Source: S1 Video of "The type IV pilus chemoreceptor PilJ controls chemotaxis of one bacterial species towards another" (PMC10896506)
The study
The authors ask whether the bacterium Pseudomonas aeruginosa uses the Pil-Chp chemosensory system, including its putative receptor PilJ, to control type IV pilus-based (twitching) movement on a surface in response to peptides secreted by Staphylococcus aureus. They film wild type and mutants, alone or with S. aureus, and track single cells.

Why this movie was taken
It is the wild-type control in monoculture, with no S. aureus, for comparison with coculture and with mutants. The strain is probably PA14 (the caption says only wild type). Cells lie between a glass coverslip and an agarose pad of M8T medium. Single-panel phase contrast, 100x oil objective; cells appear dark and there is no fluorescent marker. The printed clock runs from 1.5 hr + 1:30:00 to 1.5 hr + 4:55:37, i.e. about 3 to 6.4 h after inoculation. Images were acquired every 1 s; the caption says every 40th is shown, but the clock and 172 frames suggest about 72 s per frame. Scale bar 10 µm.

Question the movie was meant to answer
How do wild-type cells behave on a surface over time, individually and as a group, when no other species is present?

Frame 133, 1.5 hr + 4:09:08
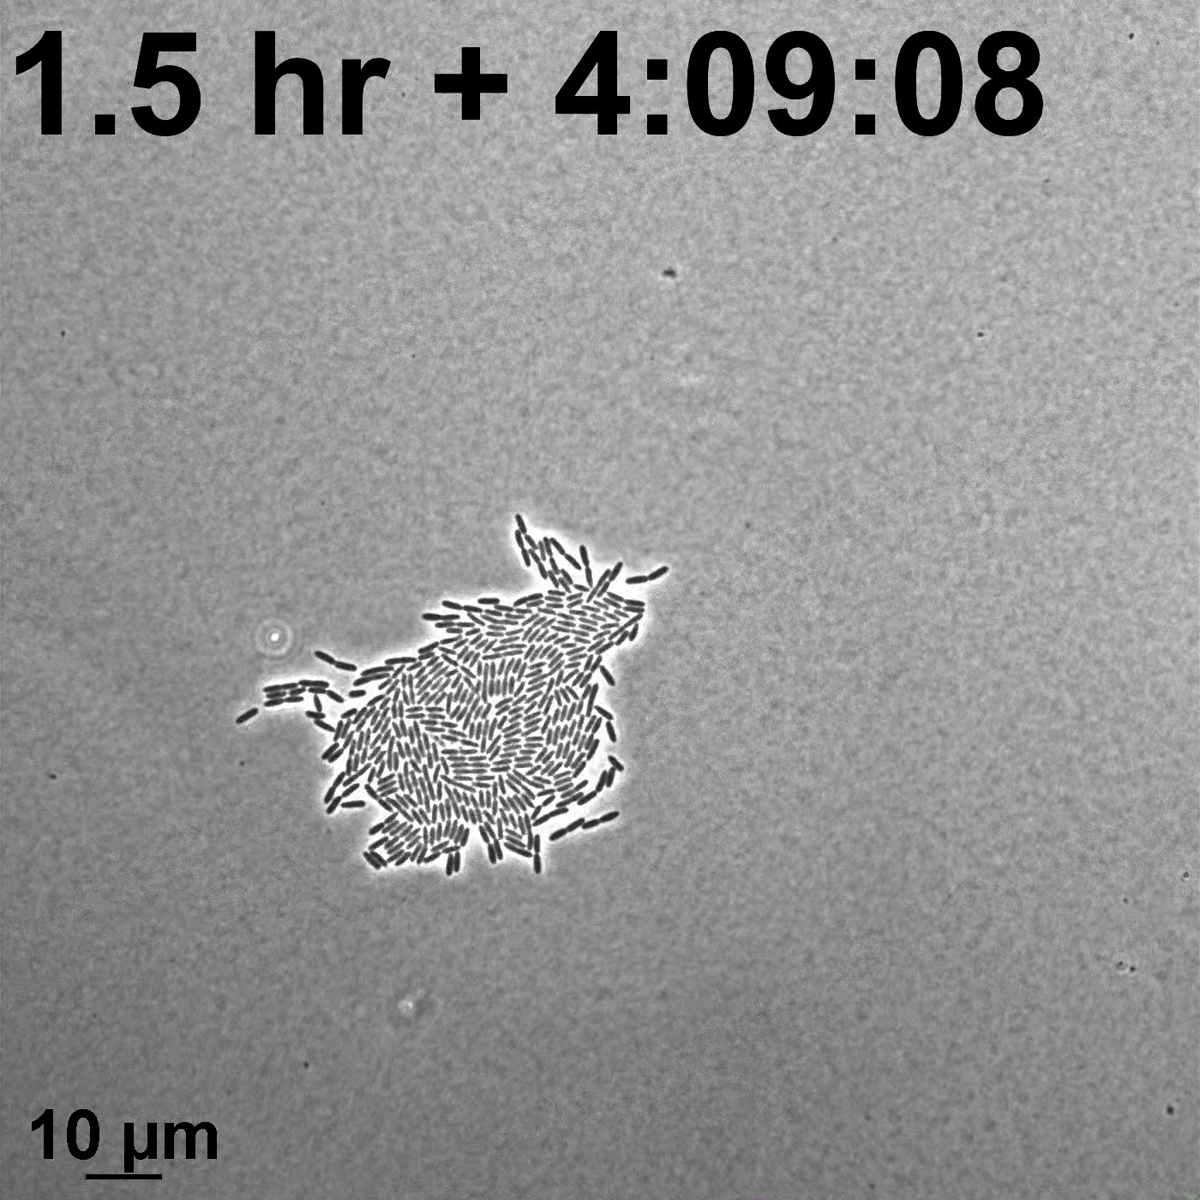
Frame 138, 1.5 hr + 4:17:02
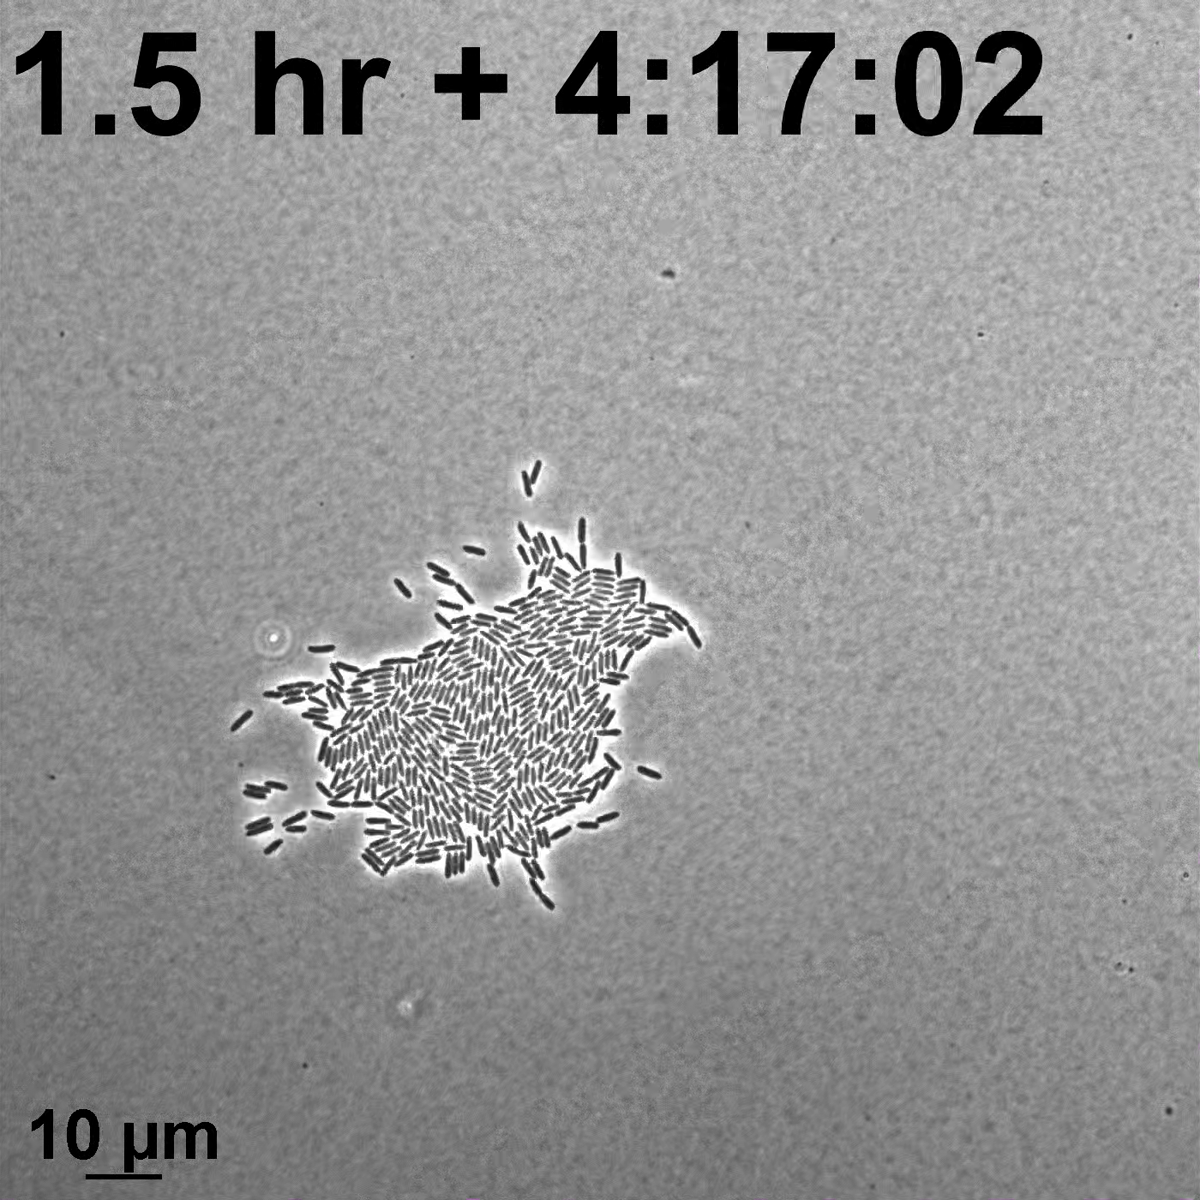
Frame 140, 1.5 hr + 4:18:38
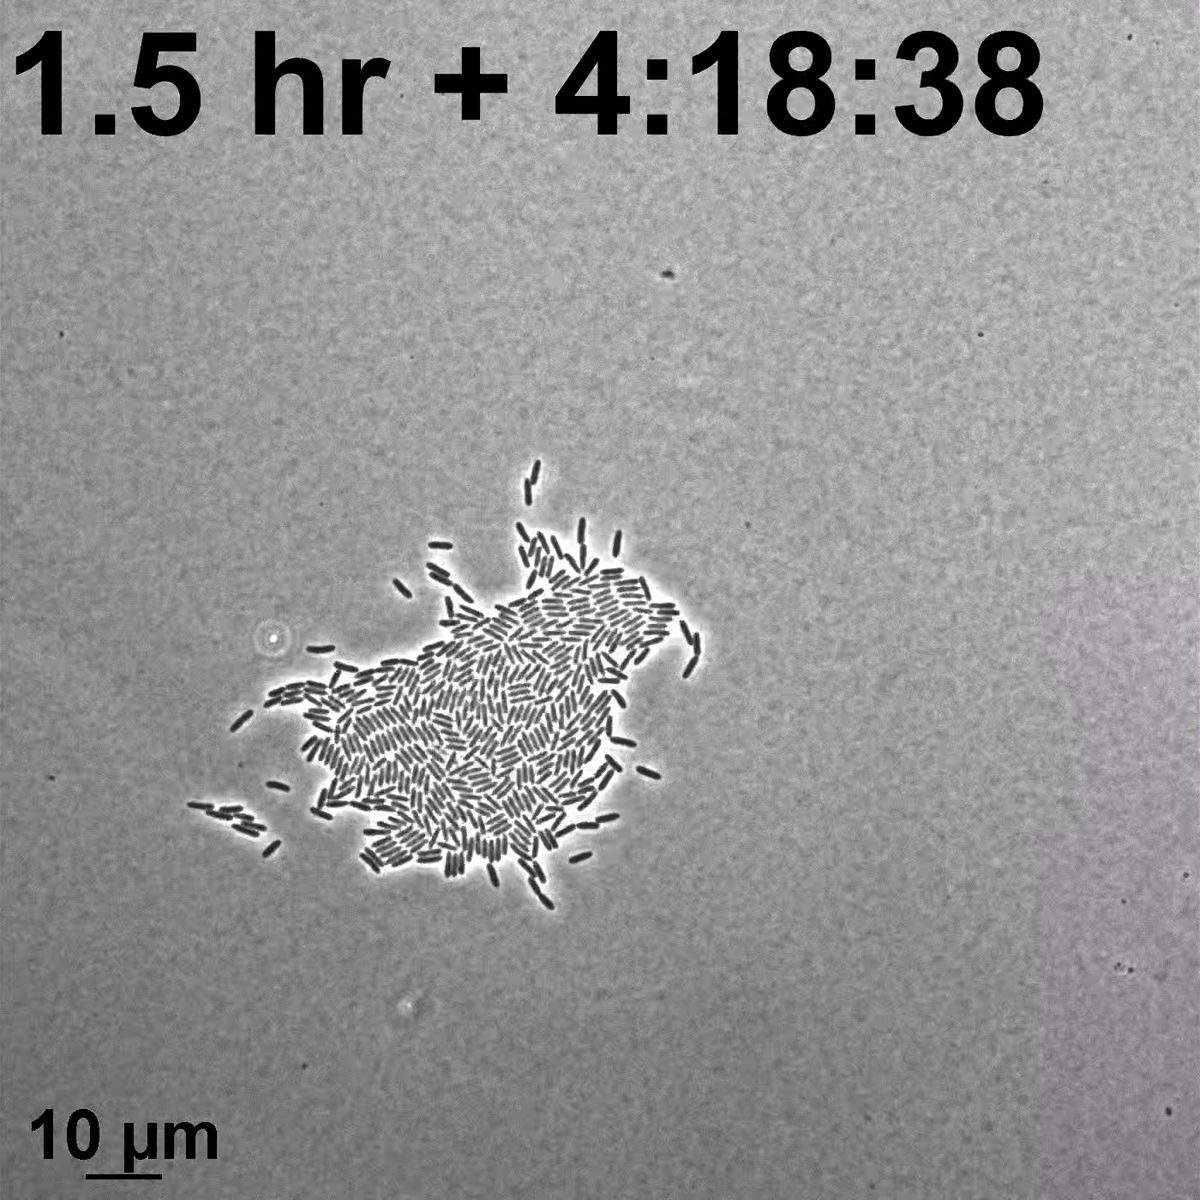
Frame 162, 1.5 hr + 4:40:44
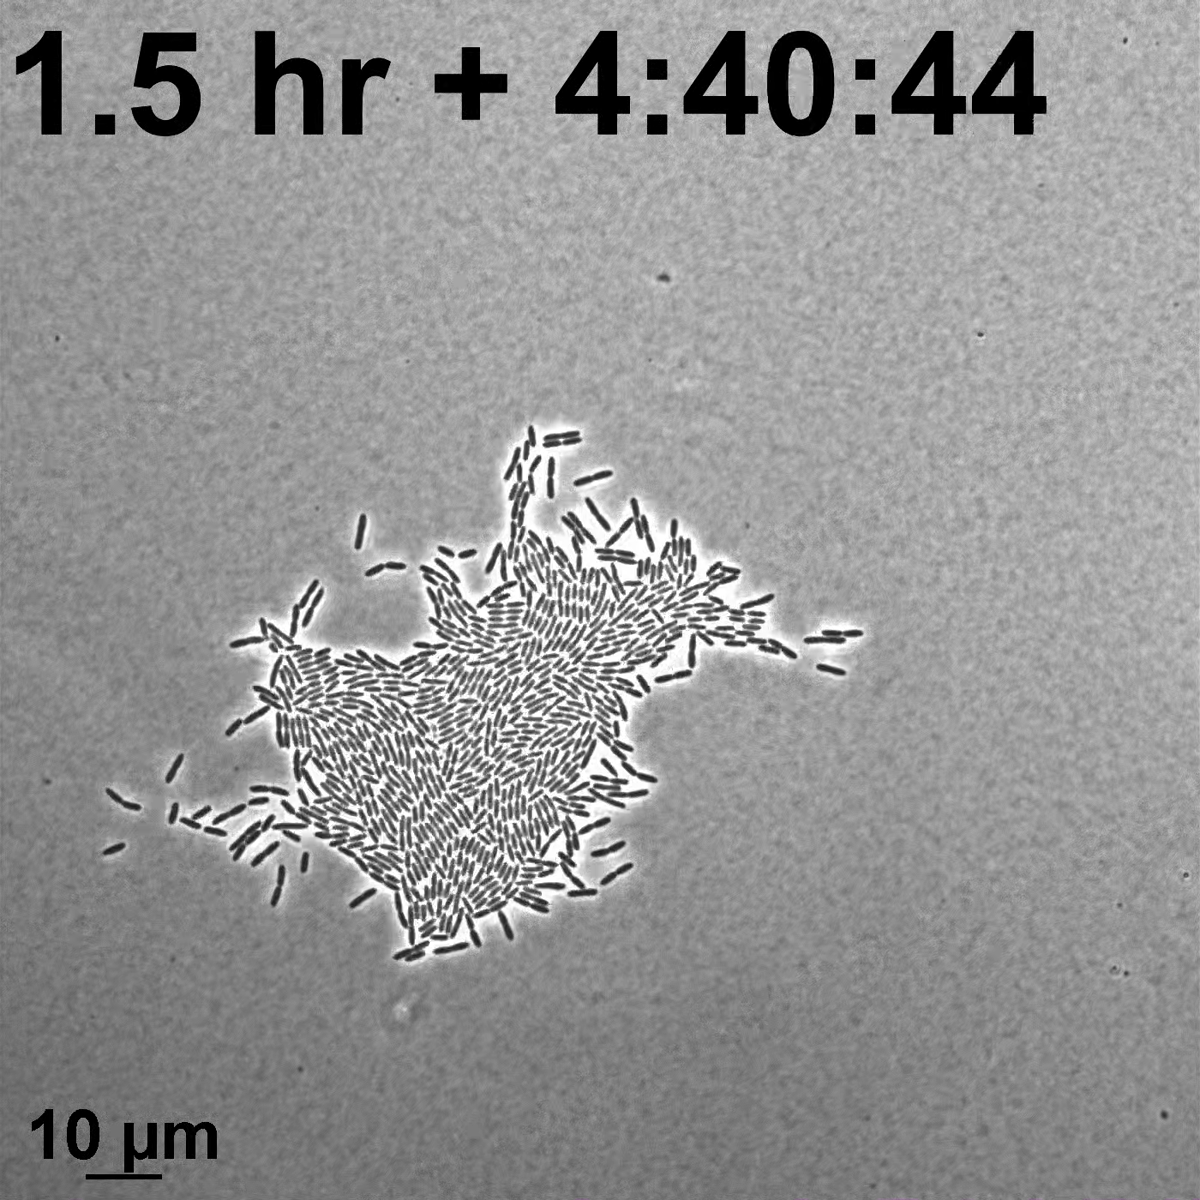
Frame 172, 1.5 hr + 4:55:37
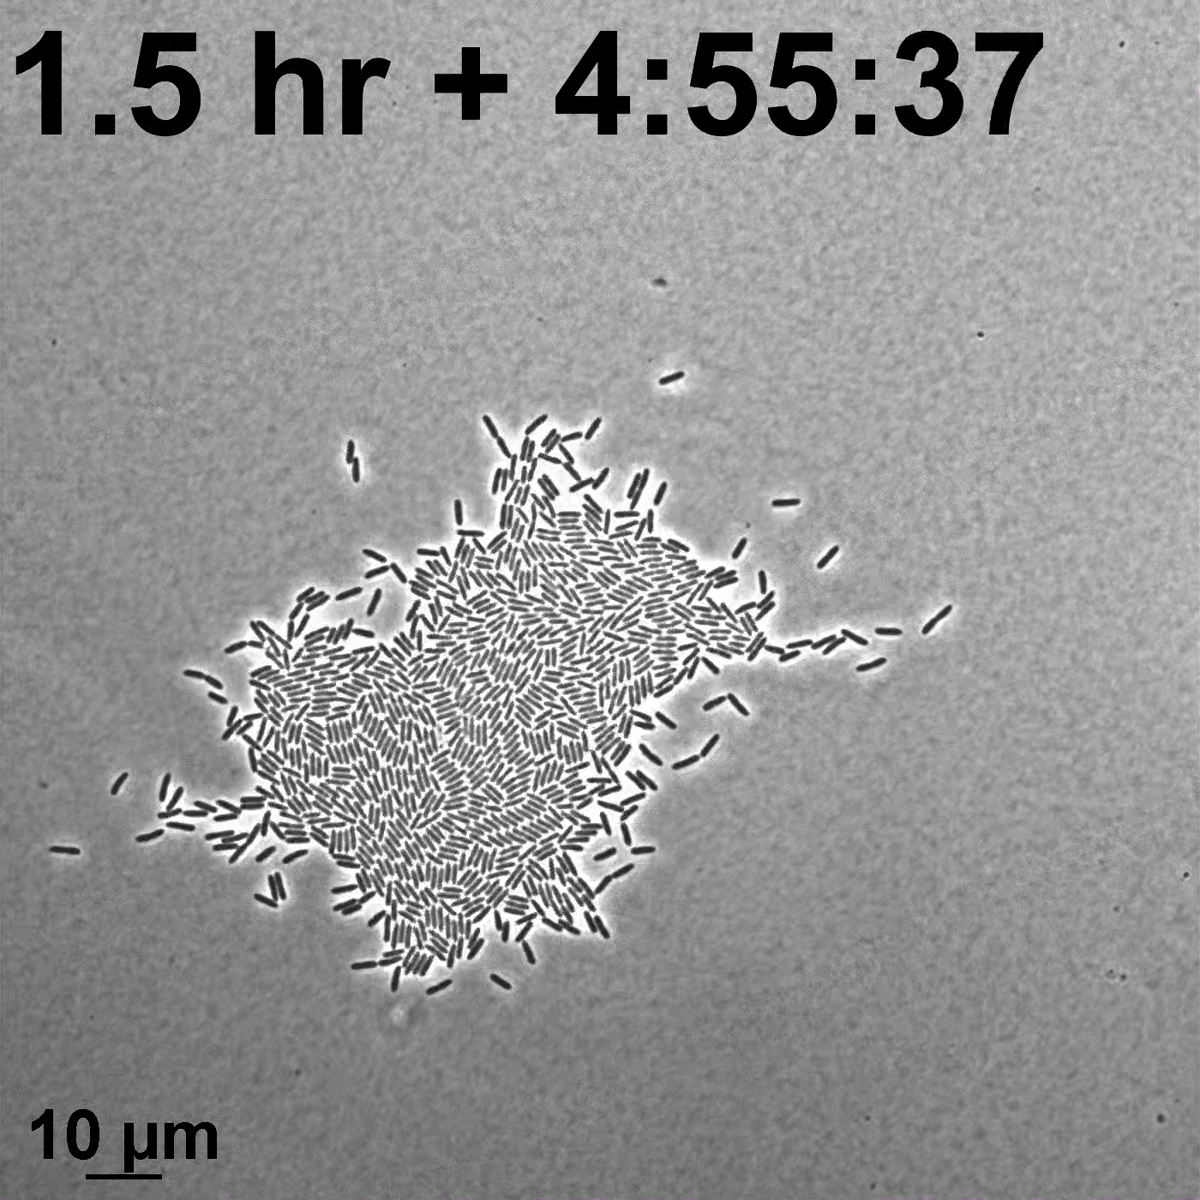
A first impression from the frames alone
Edge rods lie along the margin where it is quiet and point outward where cells leave. Seen: along much of the concave margin beside the side branch, rods lie parallel to the boundary, and the bay floor stays comparatively smooth from about 4:26 to 4:40. On the lower and flank margins many rods point outward, jut and detach. Established: type IV pili act at cell poles. Inference: a rod lying along the margin has its poles facing neighbours, so it may be poorly placed to leave, while a rod pointing outward has a free pole. Growth-driven alignment could thus gate where dispersal starts without any chemical signal. Some rods do peel off near the ends of the bay, so the separation is not strict, and orientation could be a result of pulling instead of its cause.

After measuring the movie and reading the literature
Edge rod direction not shown to gate escape
In one growing Pseudomonas microcolony, rods along a hollow in the edge do lie parallel to it and that stretch stays quiet, but equally flat rods elsewhere were overtaken by advancing cells more often, so rod direction alone does not explain where the edge stays quiet.

The first reader saw rods lying along a quiet concave bay while elsewhere rods point outward and leave, and proposed that growth-driven orientation gates where dispersal starts.

What cannot be tested comes first. There is no pilus-less mutant, no 1 s data, no view of poles, and one colony per condition. Cause is therefore inferred.

The bay is real but small. I segmented the rods and measured their angle to the local outline. Bay rods average 17 degrees from the edge and the other named margins 38-42, but the bay is only 4-6 rods at a time, 20 linked tracks. The other margins are near random, not mostly outward. The bay also advances least: 8 of 77 strips against, for example, 68 of 170 on the lower margin. Concave edges in general are not quiet.

The gate is not supported in this colony. Linking cells between frames is imperfect, so the main test needs no linking. A new front follows 35, 41 and 35% of flat, oblique and steep rods. Among flat rods alone it follows 7 of 63 in the bay and 24 of 62 on the lower margin; the difference holds when rod tracks are resampled (CI 0.06-0.48). Equal orientation, different outcome. Loss of contact is not ordered by angle (19 of 1535, 30 of 947, 9 of 681).

Some results point the other way. Tracked steep rods slid outward more often, one adjusted slope is slightly positive, and 16 rods traced back six frames were somewhat more outward. A modest contribution from orientation remains possible.

A likely account is that growth lays edge rods flat, as shown in E. coli (PMC6180060), and motility loosens this. A non-dispersing delta-pilK colony averages 19-24 degrees against 34-37 in the wild type, also at matched cell number. The wild type was 27-30 degrees earlier. But this rise is small, was complete before most cells came loose, and did not grow as loose cells increased. Some delta-pilK fits join two cells, which makes that edge look flatter than it is, and its outline is rounder. I therefore hold this account at about even odds.

The source paper analyses trajectories, step sizes and cAMP. I found no edge orientation in the passages or in Figs 1, 2, 3, 5, S2 and S3. What remains as new is a modest description in one pair of colonies.

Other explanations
1. Orientation gates departure through pole position (first reader). For: outward moves of tracked steep rods, the baseline-adjusted slope and the look-back hint (n=16). Against: no raw link to advance; flat lower-margin rods overtaken in 24 of 62 strips against 7 of 63 in the bay. Poles and pili not visible. About 20% as a real but modest contributor.
2. Geometry: curvature sets both freedom to leave and orientation. For: loss of contact 0.1% concave to 4.6% most convex. Against: partly built in, since a rod in a concavity must go further to lose contact; advance is highest in concave places. About 20%.
3. Segmentation and outline definition: merged cells and smoothing inflate the S5 and curvature differences. Shown to occur, size not measured; by eye in that same view S5 margins are still mostly flat. About 10%.

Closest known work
Nearest opened: PMC6180060 (passages), growing E. coli monolayers under agarose; most peripheral cells within about 30 deg of the boundary tangent, explained by growth-induced flow and torque. Same: geometry, measure, tangential order. Different: E. coli, and no twitching dispersal in the passages read. Left as new: only a description that edge order is weaker in one dispersing P. aeruginosa colony than in one non-dispersing delta-pilK colony.
PMC10259483 (passages): P. aeruginosa microcolony shape depends on type IV pili; cells assumed to move along their long axis; no edge-angle test in the passages read.
Not opened, search text only: PMC11868832, PMC7330051, PMC9653230.

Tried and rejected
Departure as leaving the smoothed outline: the outline itself depends on curvature. Outward move of tracked rods: strong angle effect, not trusted because rods slide axially and links are broad. Any move over 12 px: 1465 of 3197 in 3 frames, uninformative and probably dominated by mislinks. First rescaling of other movies misread the border as the scale bar; redone at about 88 px per 10 um from the displayed frames, whose automatic bar check did not isolate the bar. Stretch-level correlation of angle with advance: rho -0.04 and -0.02. Earlier comparison of early with late wild type used different edge filters; replaced in a check. Non-overlapping 6-frame subsets of the flat-rod comparison: bay 0-3 of 7-15, lower 2-7 of 8-12; the lower margin is higher in all six offsets but counts are small.

